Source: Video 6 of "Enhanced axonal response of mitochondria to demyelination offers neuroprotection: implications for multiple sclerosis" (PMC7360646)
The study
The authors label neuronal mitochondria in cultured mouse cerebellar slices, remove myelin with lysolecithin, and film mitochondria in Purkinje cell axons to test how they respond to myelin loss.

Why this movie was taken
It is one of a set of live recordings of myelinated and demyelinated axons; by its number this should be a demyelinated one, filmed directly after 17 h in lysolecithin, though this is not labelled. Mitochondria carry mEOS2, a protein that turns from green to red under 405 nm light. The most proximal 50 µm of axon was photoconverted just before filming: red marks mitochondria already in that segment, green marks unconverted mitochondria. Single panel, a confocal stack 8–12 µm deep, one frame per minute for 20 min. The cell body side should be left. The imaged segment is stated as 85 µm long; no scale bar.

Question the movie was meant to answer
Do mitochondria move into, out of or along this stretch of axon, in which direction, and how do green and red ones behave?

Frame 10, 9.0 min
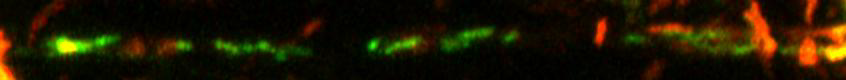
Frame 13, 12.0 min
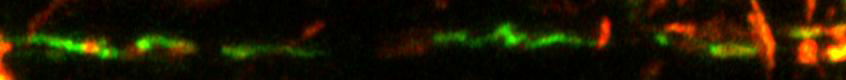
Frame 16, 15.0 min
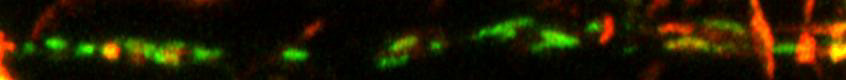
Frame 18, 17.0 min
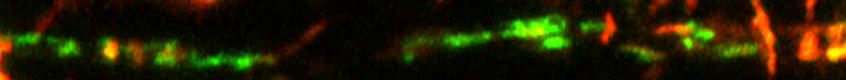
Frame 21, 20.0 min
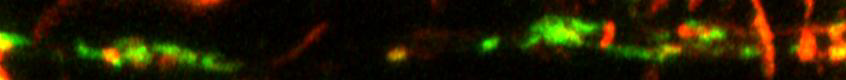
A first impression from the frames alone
Travelling mitochondria jam into one dense cluster at a fixed stretch. Separate mitochondria gather within one or two minutes into a bright mass that persists for at least 4 min and compacts as stragglers join. Its leading edge stays at the short profile, although one mitochondrion passed there by 13 min and a strand extends beyond at 20 min. A queue formed at the same place at 12 min. A partial barrier or local stop signal fits: calcium acting through Miro, high ATP use at a former node, a branch point, a constriction, or an early transport block in an injured axon. Whether the jam is protective docking or incipient damage is open.

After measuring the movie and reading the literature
Arriving mitochondria pile up in a demyelinated axon
In one nerve fibre matched to a demyelinated example in the paper, green mitochondria collect into a dense clump about 8–10 µm long that lasts the final five frames while creeping forward and losing some signal, so the pile-up is real but a blockage is not shown.

What the film cannot show comes first. At one frame a minute no arrival is tracked, and visible upstream mitochondria lose far too little to supply the largest gain. There is no membrane, calcium or node label, and the stack is projected. The cause of the clump is therefore untested.

What is seen is one event in one axon. New green in front of a short red profile holds at most 550 px in frames 1-10, fills unevenly from frame 11, and jumps from 1274 to 2217 px between frames 16 and 17. The jump survives three other thresholds. For the last five frames the pattern correlates at 0.72-0.85 from minute to minute, against 0.21 or less in the middle of the axon. Material has stopped; focus, frame repeats or drift do not explain it. Single earlier steps elsewhere also reach about 0.7, so it is the run of four that matters.

Several details of the first reading fail. The mass creeps about 1.5 µm distally. From frame 19 to 21 it loses area and about 29% of its green while a strand beyond the profile grows. Late intensities are clipped. Green beyond the site does not fall, and a proximal stretch also fills, so a barrier is not shown. Mitochondria ran along both margins of this wide stretch beforehand. The simplest reading is a leaky pile-up or docking of an enlarged flow; that is inference.

Two other movies matched to demyelinated panels retain green at 758 and 634 px, two matched to myelinated panels at 109 and 138, and an unmatched one at 223, against 1725 here. This movie is highest in 12 of 12 settings, though display scaling between files is unknown. Neither of the two repeats is as dense, and both lie beside stationary red mitochondria.

The paper plots the event without naming it: Fig 1e panel ix carries the same block and landmark line. By eye, late dense blocks appear in 3 of 5 demyelinated and 0 of 5 myelinated panels, which is only suggestive. The legend says new mitochondria kept moving and sometimes co-localised with stationary ones. The nearest other opened paper proposes that Purkinje mitochondria stop and accumulate under inflammation; a jamming model also exists. This is a clear single case of a known kind, with its mechanism open.

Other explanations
1. True local block or incipient transection (axonal bulb), about 15%. For: dense arrest; more bulbs at 1 d after lysolecithin in the paper (Fig 1k). Against: green beyond the profile (x 612-740) does not fall, 96k at frame 16 to 175k at frame 21, though retrograde supply could do that; the cluster loses signal and creeps forward.
2. Calcium/Miro arrest or former-node docking, about 10%. For: abrupt arrest. Against: no marker; in stimulated normal peripheral nerve mitochondria do not gather at nodes (PMC3876979), a different tissue.
3. Overlap in depth only, about 5%. Against: passing objects would not keep correlations of 0.72-0.85 over four steps. Stopped neighbours at different depths remain possible.
4. Imaging artefact, about 5%. Against: steady landmark and sharpness, no duplicates, jump at all thresholds tried. For: missing source of mass at frame 17, clipping; part of that jump may be brightening.
5. Fusion into a network, about 5%. Red/green inside rises 0.35 to 0.45, but clipping and cross-talk could give this.

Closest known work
Nearest opened paper besides the source: PMC4551771 (passages). Same: mouse cerebellar slice, Purkinje axon mitochondria filmed for 20 min; after LPS more are stationary, and authors propose motile ones 'stop and accumulate all along the axon'. Differs: inflammation, not lysolecithin; the passages read do not follow one cluster forming. Left as new: only the minute-by-minute formation of one dense cluster in a demyelinated axon, already plotted by the source.
PMC7360646 (source, opened): Fig 1e ix plots it without comment.
PMC13131547 (opened, passages): model preprint; collisions form temporary jams, sustained jams swell the axon. Simulation only.
PMC8257784 (opened, passages): Purkinje axon swellings, about half near Caspr, contain mitochondria but are not enriched in organelles.
PMC3876979 (opened, passages): no accumulation at nodes on stimulation.
PMC5089982 and PMC5021937: abstracts only.
Older work on syntaphilin docking in demyelinated axons is cited by the source; the search did not return it and it was not read.

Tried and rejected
Focus jump, frame repeat and drift as the cause: rejected. Threshold dependence: rejected. Cluster pushing the landmark: shape change too small and starts earlier, not claimed. Transfer from visible upstream mitochondria at frames 16-17: too small. Unique stop site: rejected, a proximal stretch also fills. Swelling caused by the cluster: envelope change of a few pixels, not claimed. ESM8 as a myelinated control: withdrawn, no panel match. Searches for older live-imaging studies of demyelinated axons returned nothing nearer.

